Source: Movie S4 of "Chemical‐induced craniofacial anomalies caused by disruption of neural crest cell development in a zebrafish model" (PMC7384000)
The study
The authors expose wild-type zebrafish embryos (RIKEN WT) to 12 chemicals known to be teratogens in mammals, and examine the head skeleton, cartilage cells, gene expression, eyes, otic vesicles and heart. Chorions are removed, exposure starts at 4 hours post fertilization (hpf), and the solution is replaced daily.

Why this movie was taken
It is one of a set of heart recordings, one per treatment plus untreated and DMSO (vehicle) controls. This embryo was treated with methotrexate (MTX; 200 µM is the stated exposure concentration). The heart, made of one atrium and one ventricle, was examined at 72 hpf. According to the caption of the first movie in the set, embryos were embedded in 3% methylcellulose and recorded under a stereomicroscope. Single panel, bright-field; no fluorescent marker, so colours do not report any molecule. Such movies were used to measure atrium and ventricle size and to count beats in a 10 s window. No clock, label or scale bar is printed; frame interval and scale are not given.

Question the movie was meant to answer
What do the shape, size and beating of the heart look like in an embryo exposed to methotrexate?

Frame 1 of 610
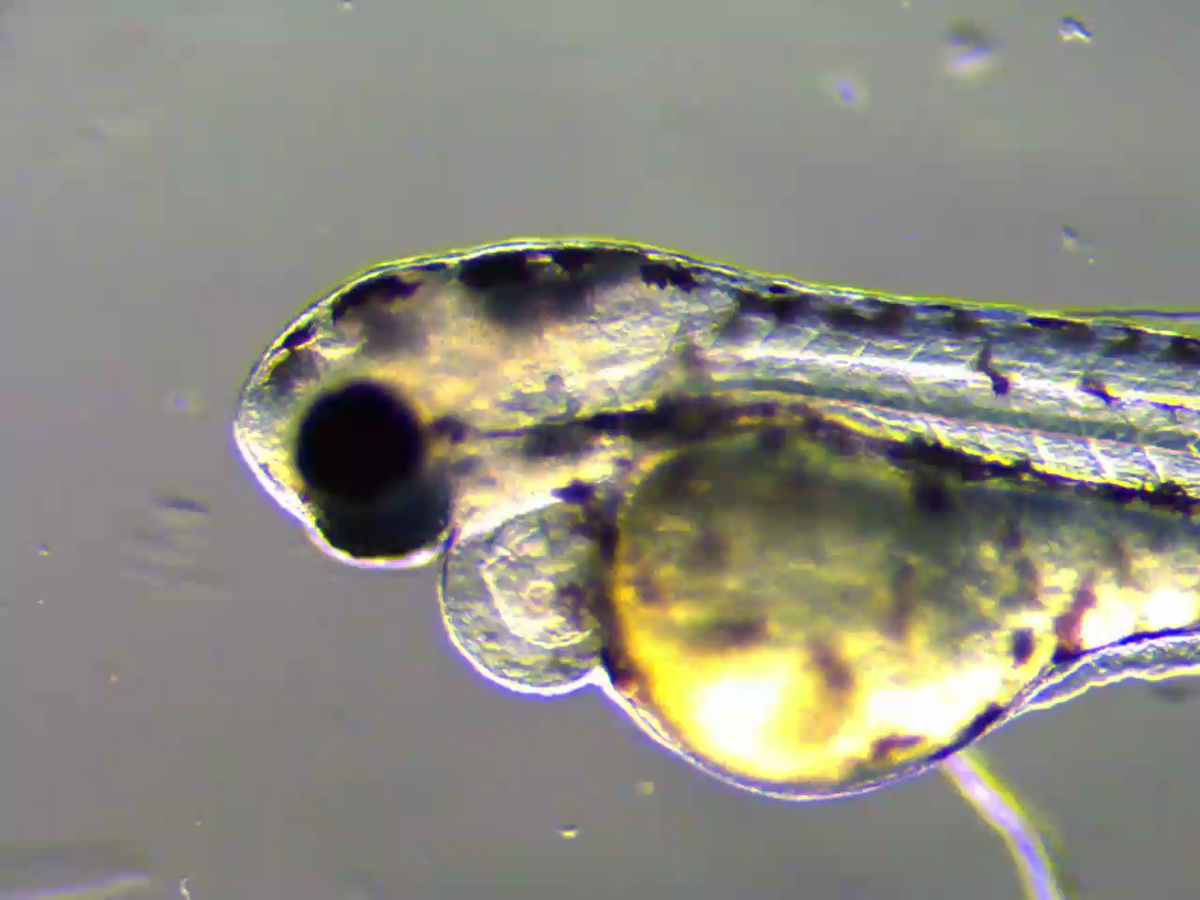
This is the heart of a methotrexate-treated zebrafish embryo, lying in the pericardial cavity between the head and the yolk. Normally, blood returns across the yolk into the atrium, passes the atrioventricular canal into the ventricle and leaves through the outflow tract toward the gill arches. Pacemaker cells at the venous inlet start each beat, and by 72 hpf the tube has looped, so that in side view the atrium lies dorsal to the ventricle (PMC7838705). Methotrexate blocks dihydrofolate reductase, starving dividing cells of the folates needed to make thymidylate and purines. Exposure from 4 hpf therefore spans the period when heart progenitors and neural crest expand, and the movie asks what heart results and how it beats.

The pericardium bulges far below the throat and holds clear fluid around a curved heart, whereas the sac of the untreated and vehicle embryos in this set fits closely around the heart. This indicates pericardial oedema. Fluid accumulates there when circulation is weak, but also when osmotic or vascular barriers fail, so this alone does not prove pump failure. The chambers overlap and their boundary is unclear in this bright-field side view. The eye is only about 60% as wide as in those controls, no lower jaw projects beneath it and the yolk remains bulky, consistent with impaired or delayed development, while melanophores and retinal pigment have formed. One frame cannot show whether the heart contracts.

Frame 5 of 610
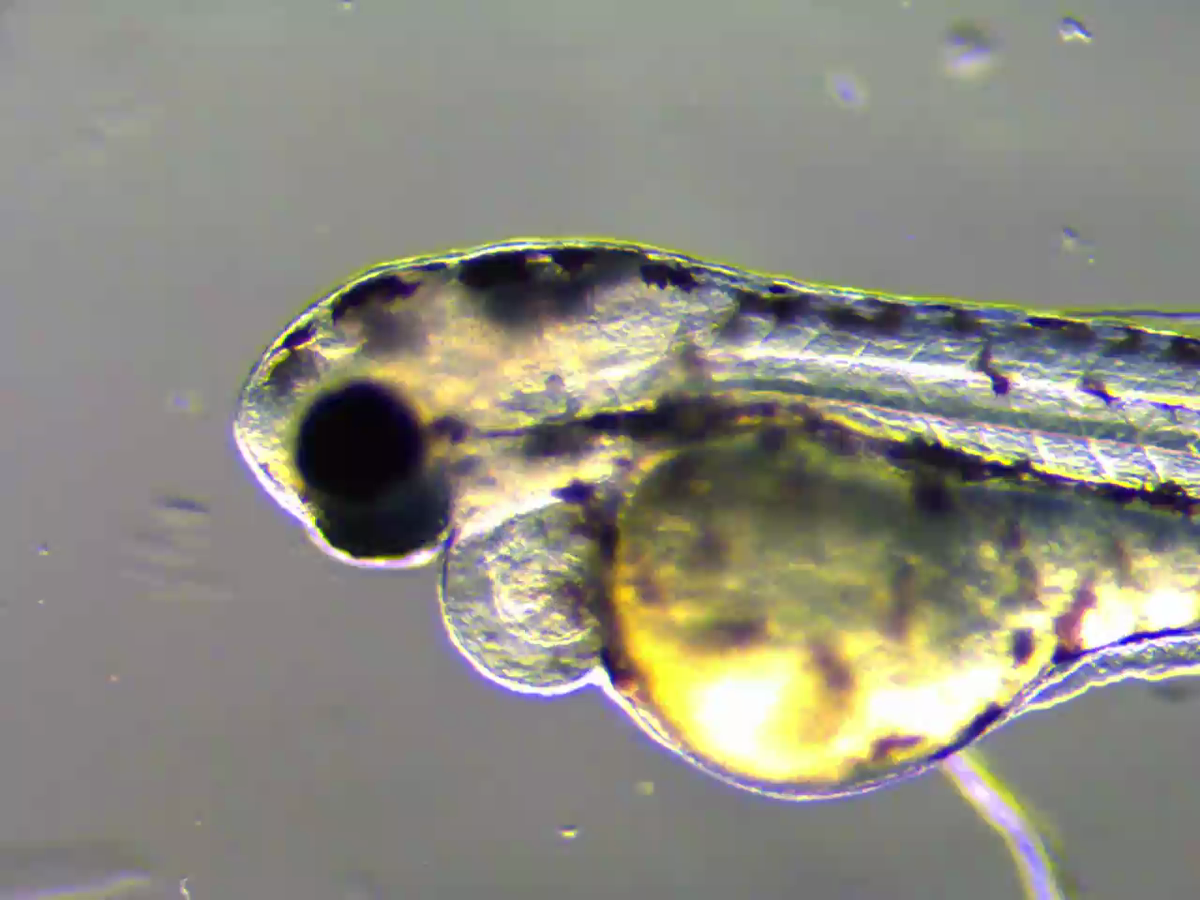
The heart is beating: its muscle wall contracts within these few frames. The outer curve of the heart pulls in toward the yolk and the open ring inside it closes into a compact, poorly defined mass, while the eye, yolk and pericardial wall stay put, so this is neither drift nor a body twitch. Cardiomyocytes are therefore differentiated and electrically excitable despite methotrexate. As in other vertebrate hearts, each action potential should release calcium that engages the sarcomeres, and current passing between cells through gap junctions lets the wall shorten together.

The shortening wall is probably mainly ventricular, since it lies farthest from the venous inlet, but the chambers still overlap too much to be sure or to read an atrium-to-ventricle order. The pericardial sac keeps its outline as the heart shrinks, so fluid probably shifts into the space the heart vacates. Inward movement shows contraction, not how much blood is ejected, and one partial beat gives no rate.

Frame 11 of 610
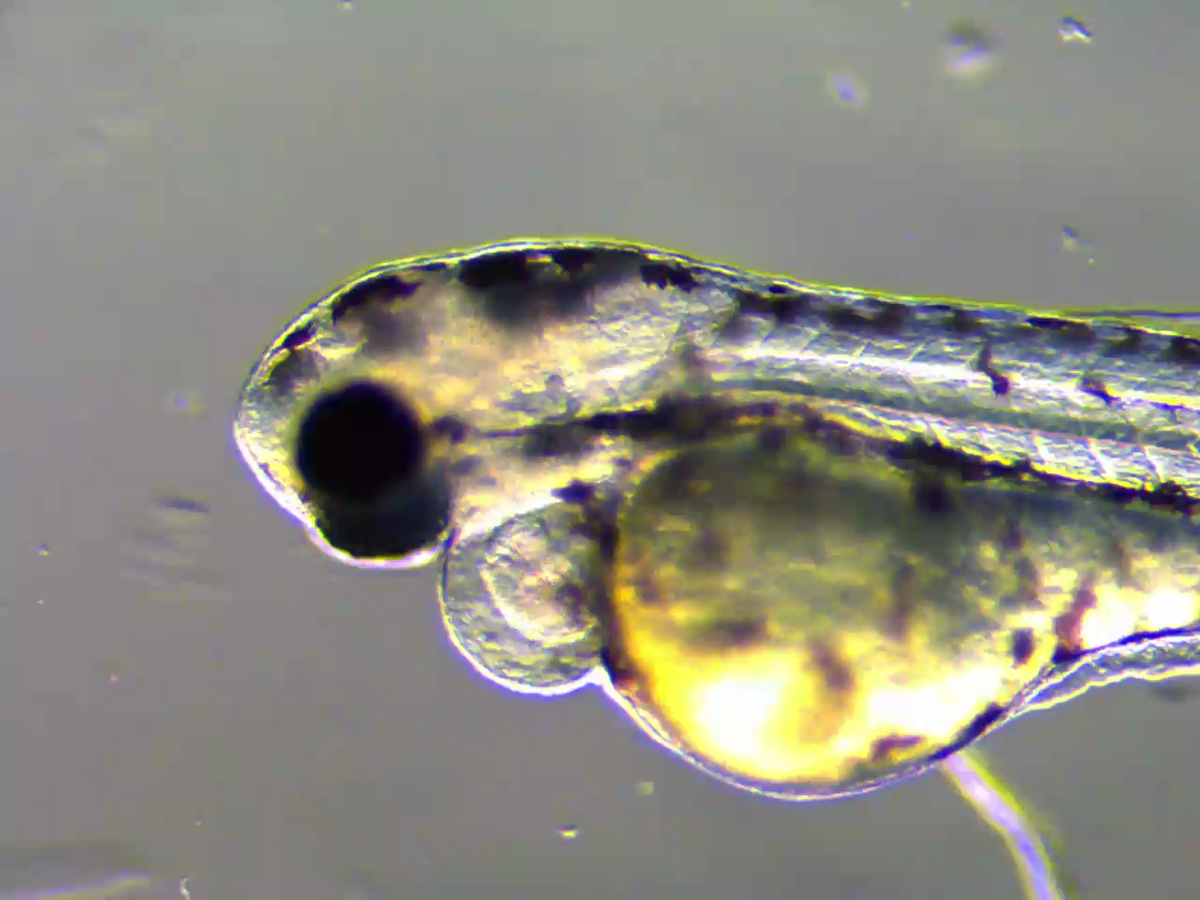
The heart wall is relaxing and a chamber is refilling, so the contraction seen earlier is reversible. The heart stays compact at first, then its edge swings outward toward the throat and front of the pericardial sac. The wall becomes a smoother, clearer arc around a wider interior. Most of the expansion is on the side toward the head; the lower arc hardly shifts, so the heart is changing shape rather than sliding as a whole.

In vertebrate cardiomyocytes, relaxation follows when calcium is pumped back into the sarcoplasmic reticulum and exchanged out of the cell, releasing the cross-bridges. Blood pushed in by the atrium or returning from the yolk probably then stretches the slack wall, although no blood cells can be followed here. The uneven expansion could mean that one chamber fills while its neighbour stays small, but the atrioventricular boundary is still hidden. The swollen pericardium does not visibly prevent this expansion, though whether filling is normal cannot be judged without a control.

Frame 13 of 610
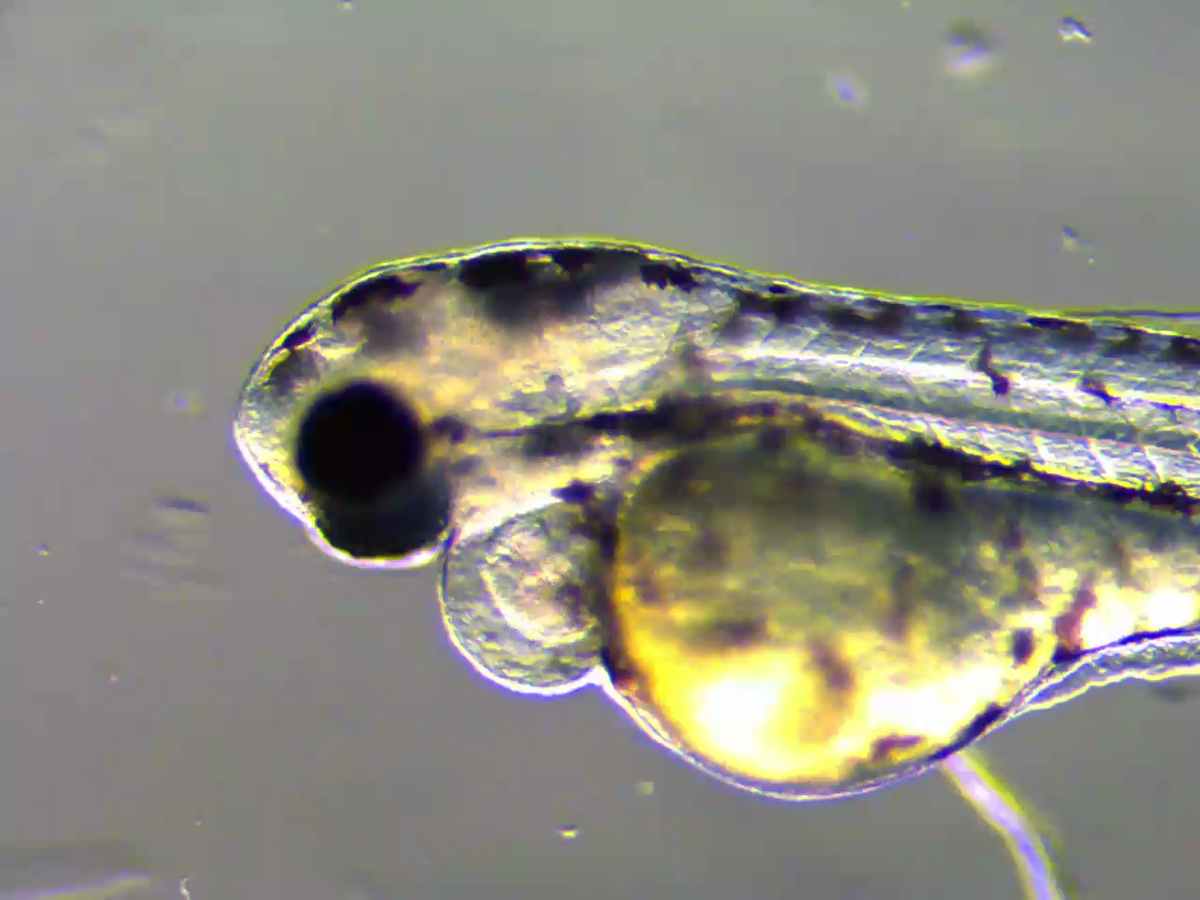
The heart did not visibly change over these two frames: the wall stays in the reopened arc it had just reached, and neither a new inward pull nor further expansion can be seen. The rest of the embryo is equally unchanged, down to fine texture, so the recording most likely shows the same picture twice. The stillness therefore says nothing about whether the cardiomyocytes are at rest, still being stretched by incoming blood, or about to shorten.

Whether filling is complete cannot be judged, because the atrium is still not separable from the rest of the heart, and no pause in rhythm or slow heart rate should be read from this step.

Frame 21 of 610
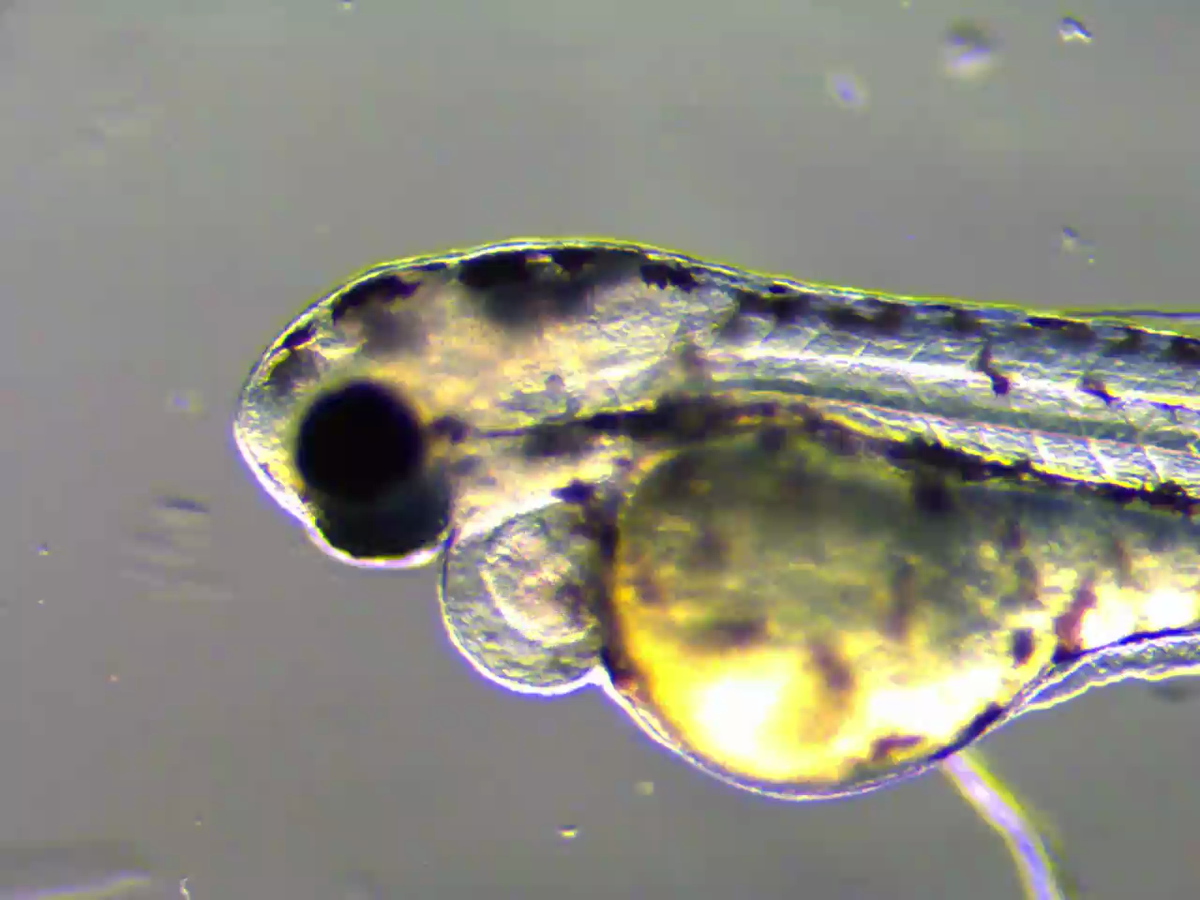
The heart did not visibly change, and this is a hold in the recording rather than a pause of the heart. The picture repeats almost exactly, including the background, and the untreated and vehicle recordings in the same set freeze at the same frames. Three embryos would not stop their hearts together at the same point in separate recordings.

The hold therefore gives no evidence of a long diastole, slow pacemaking or failed conduction under methotrexate, and it hides whatever the heart did meanwhile. Rhythm can be judged only from beats outside it.

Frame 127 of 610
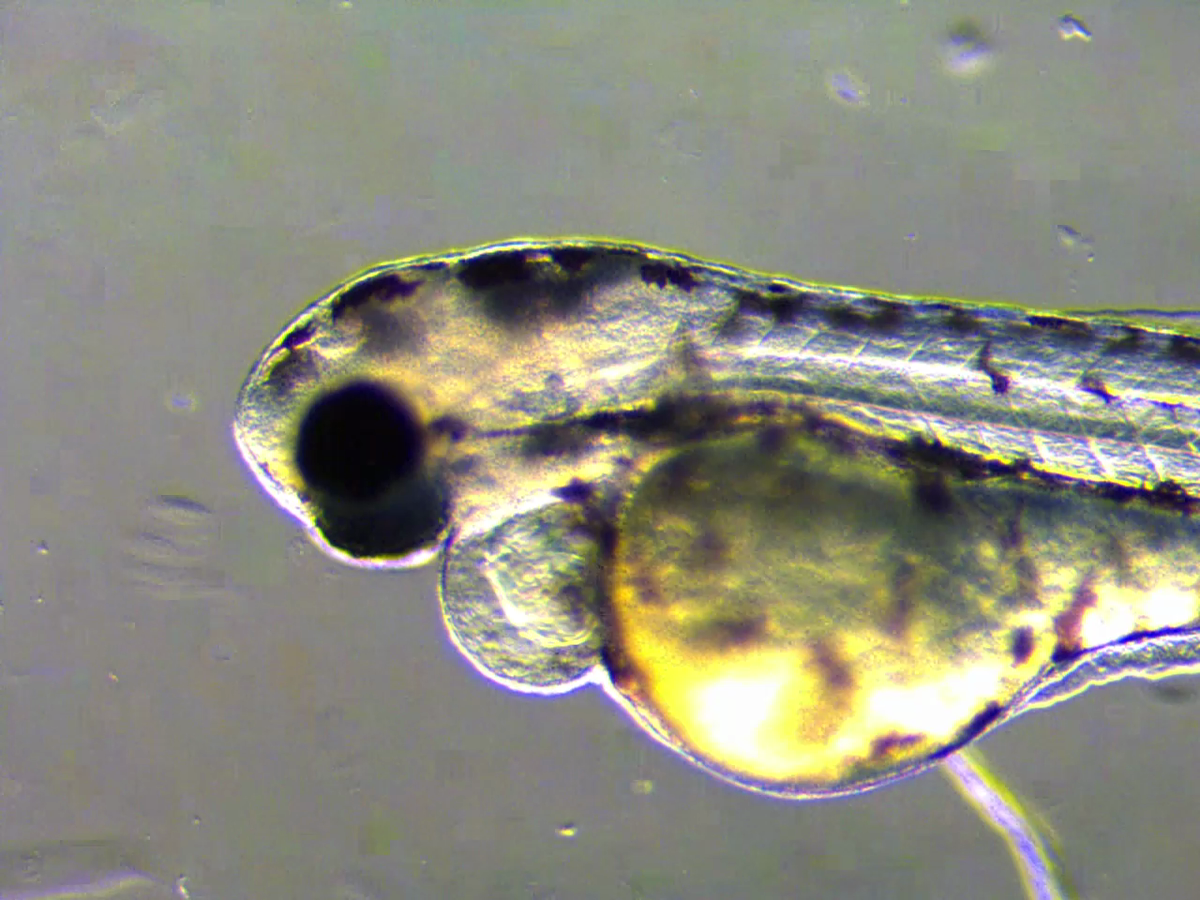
The heart resumes visible beating when the hold ends, near frame 26, and then contracts about every 20 frames, with five beats before this one. Its pacemaker and muscle thus produce contractions that fully reverse. In the latest beat, the wide front wall pulls inward within a few frames, the heart stays compact and poorly outlined for about half the cycle, and its smooth edge reopens toward the throat; by frame 127 it is partly refilled.

At its widest the heart shows two outward bulges separated by a notch in the front wall: a rounded lobe tucked under the throat and a larger one below it. Both widen and shrink nearly together, so the lobe could be part of the ventricle or its outflow end, rather than an atrium filling while the ventricle empties; the chambers still overlap too much to decide. The heart's resting position and the swollen pericardial sac show no lasting change. The oedema is therefore stable on this timescale, as expected if it built up over hours of development. Without the frame interval, the cycle cannot be turned into a rate.

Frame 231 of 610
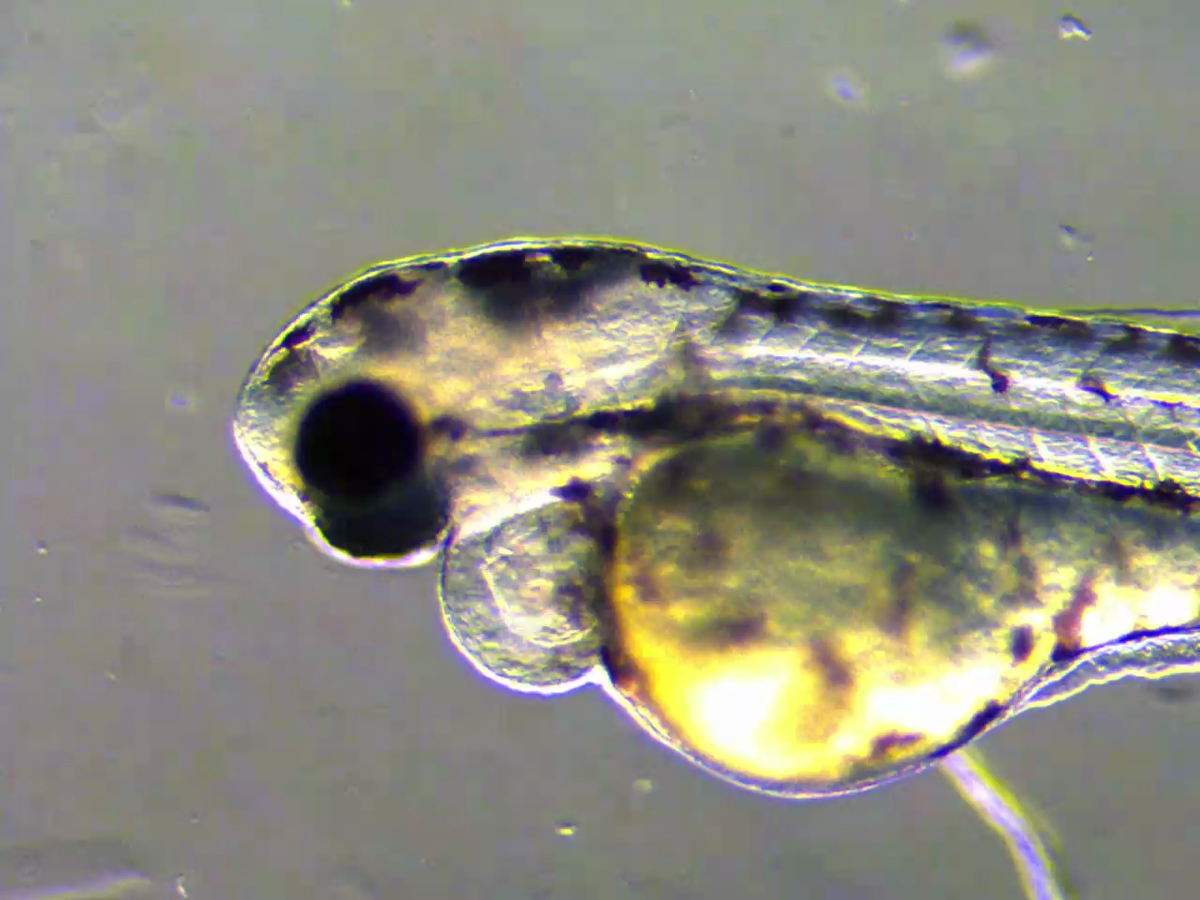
The heart keeps a repeatable rhythm: five more beats follow at intervals of about 18 to 22 frames, so pacing has neither drifted nor failed. The broad wall draws in over about five frames, stays compact for roughly eight, and then refills in two steps. First the front wall swings back to a rounded outline; then the heart stretches to its widest, with the lobe under the throat standing tall, just before the next inward movement. The second step may be atrial contraction topping up the ventricle, but atrial shortening is not seen directly.

The muscle returns to nearly the same relaxed shape and the pericardial sac stays equally swollen. No distinct haemoglobin-rich pool marks the chamber as it fills, at most a faint tint. The untreated and vehicle embryos show an obvious blood pool near the yolk in the same kind of recording, so this heart probably carries little blood. Folate-deficient zebrafish do have less haemoglobin and fewer erythrocytes (PMC5703520), although blood could also be pooled elsewhere. Methotrexate has not abolished excitation or contraction here, and these frames do not measure pumping efficiency.

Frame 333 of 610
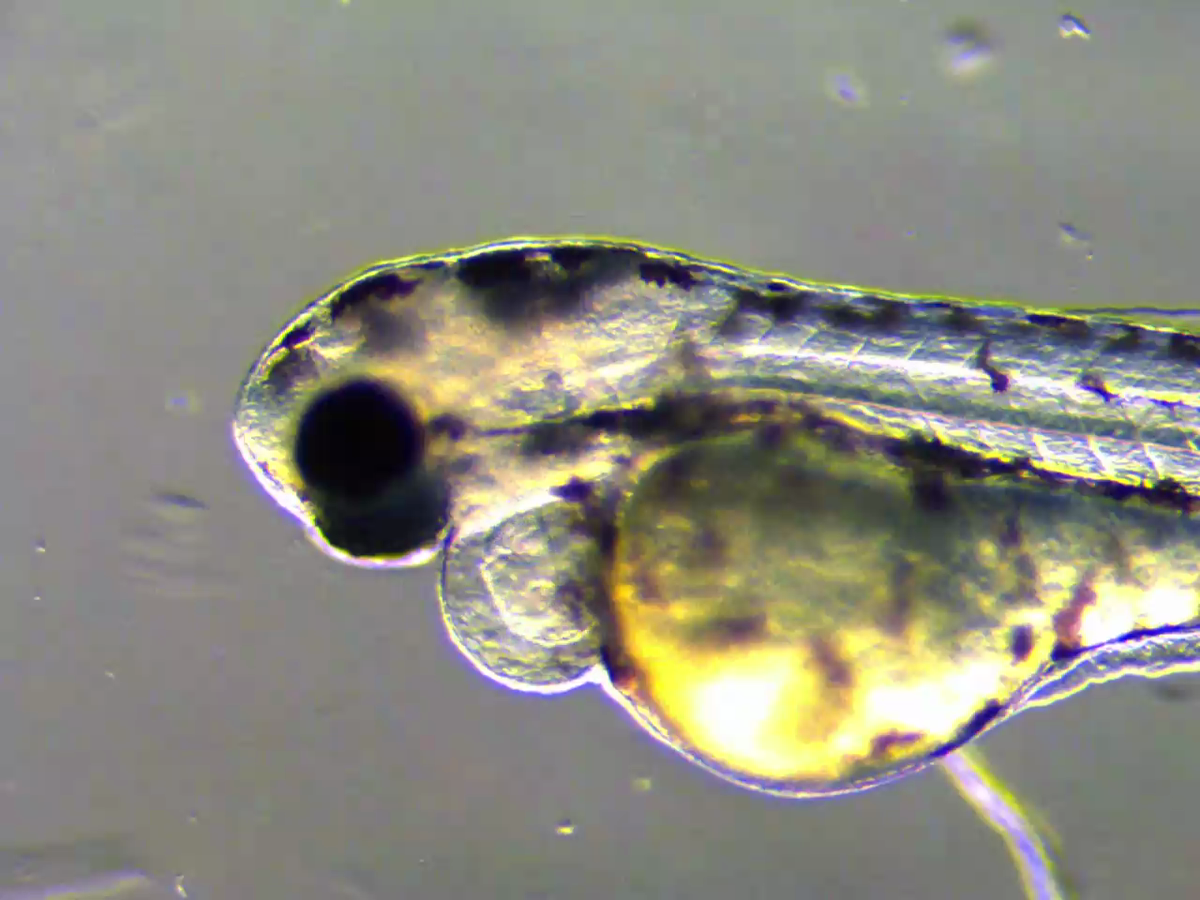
The heart's rhythm continues through five more contractions, but one arrives off schedule in the recording. Around frames 285 to 298 only two half-open pictures are shown, each repeated for several frames, and the next contraction comes about 24 frames after the previous one. The following beat then comes about 16 frames later, so the pair together still takes two normal cycles. A delayed display explains this more simply than a blocked impulse or a compensating pacemaker, and no beat is missing. The beat ending at this frame again takes about 20 frames: the wall pulls inward within a few frames, the heart stays compact for about eight, and the front wall swings back toward the throat.

Even at its widest, the heart leaves a clear margin of fluid inside the pericardial sac, which shows how distended the sac is but does not prove a small heart. As the heart reaches its widest, a fold briefly sharpens inside its outline on the yolk side, then fades as the wall starts inward. This may be the junction between atrium and ventricle or two overlapping walls, so neither chamber can yet be measured confidently. Whether methotrexate limited the number of cardiomyocytes, altered looping, or simply delayed development cannot be distinguished here.

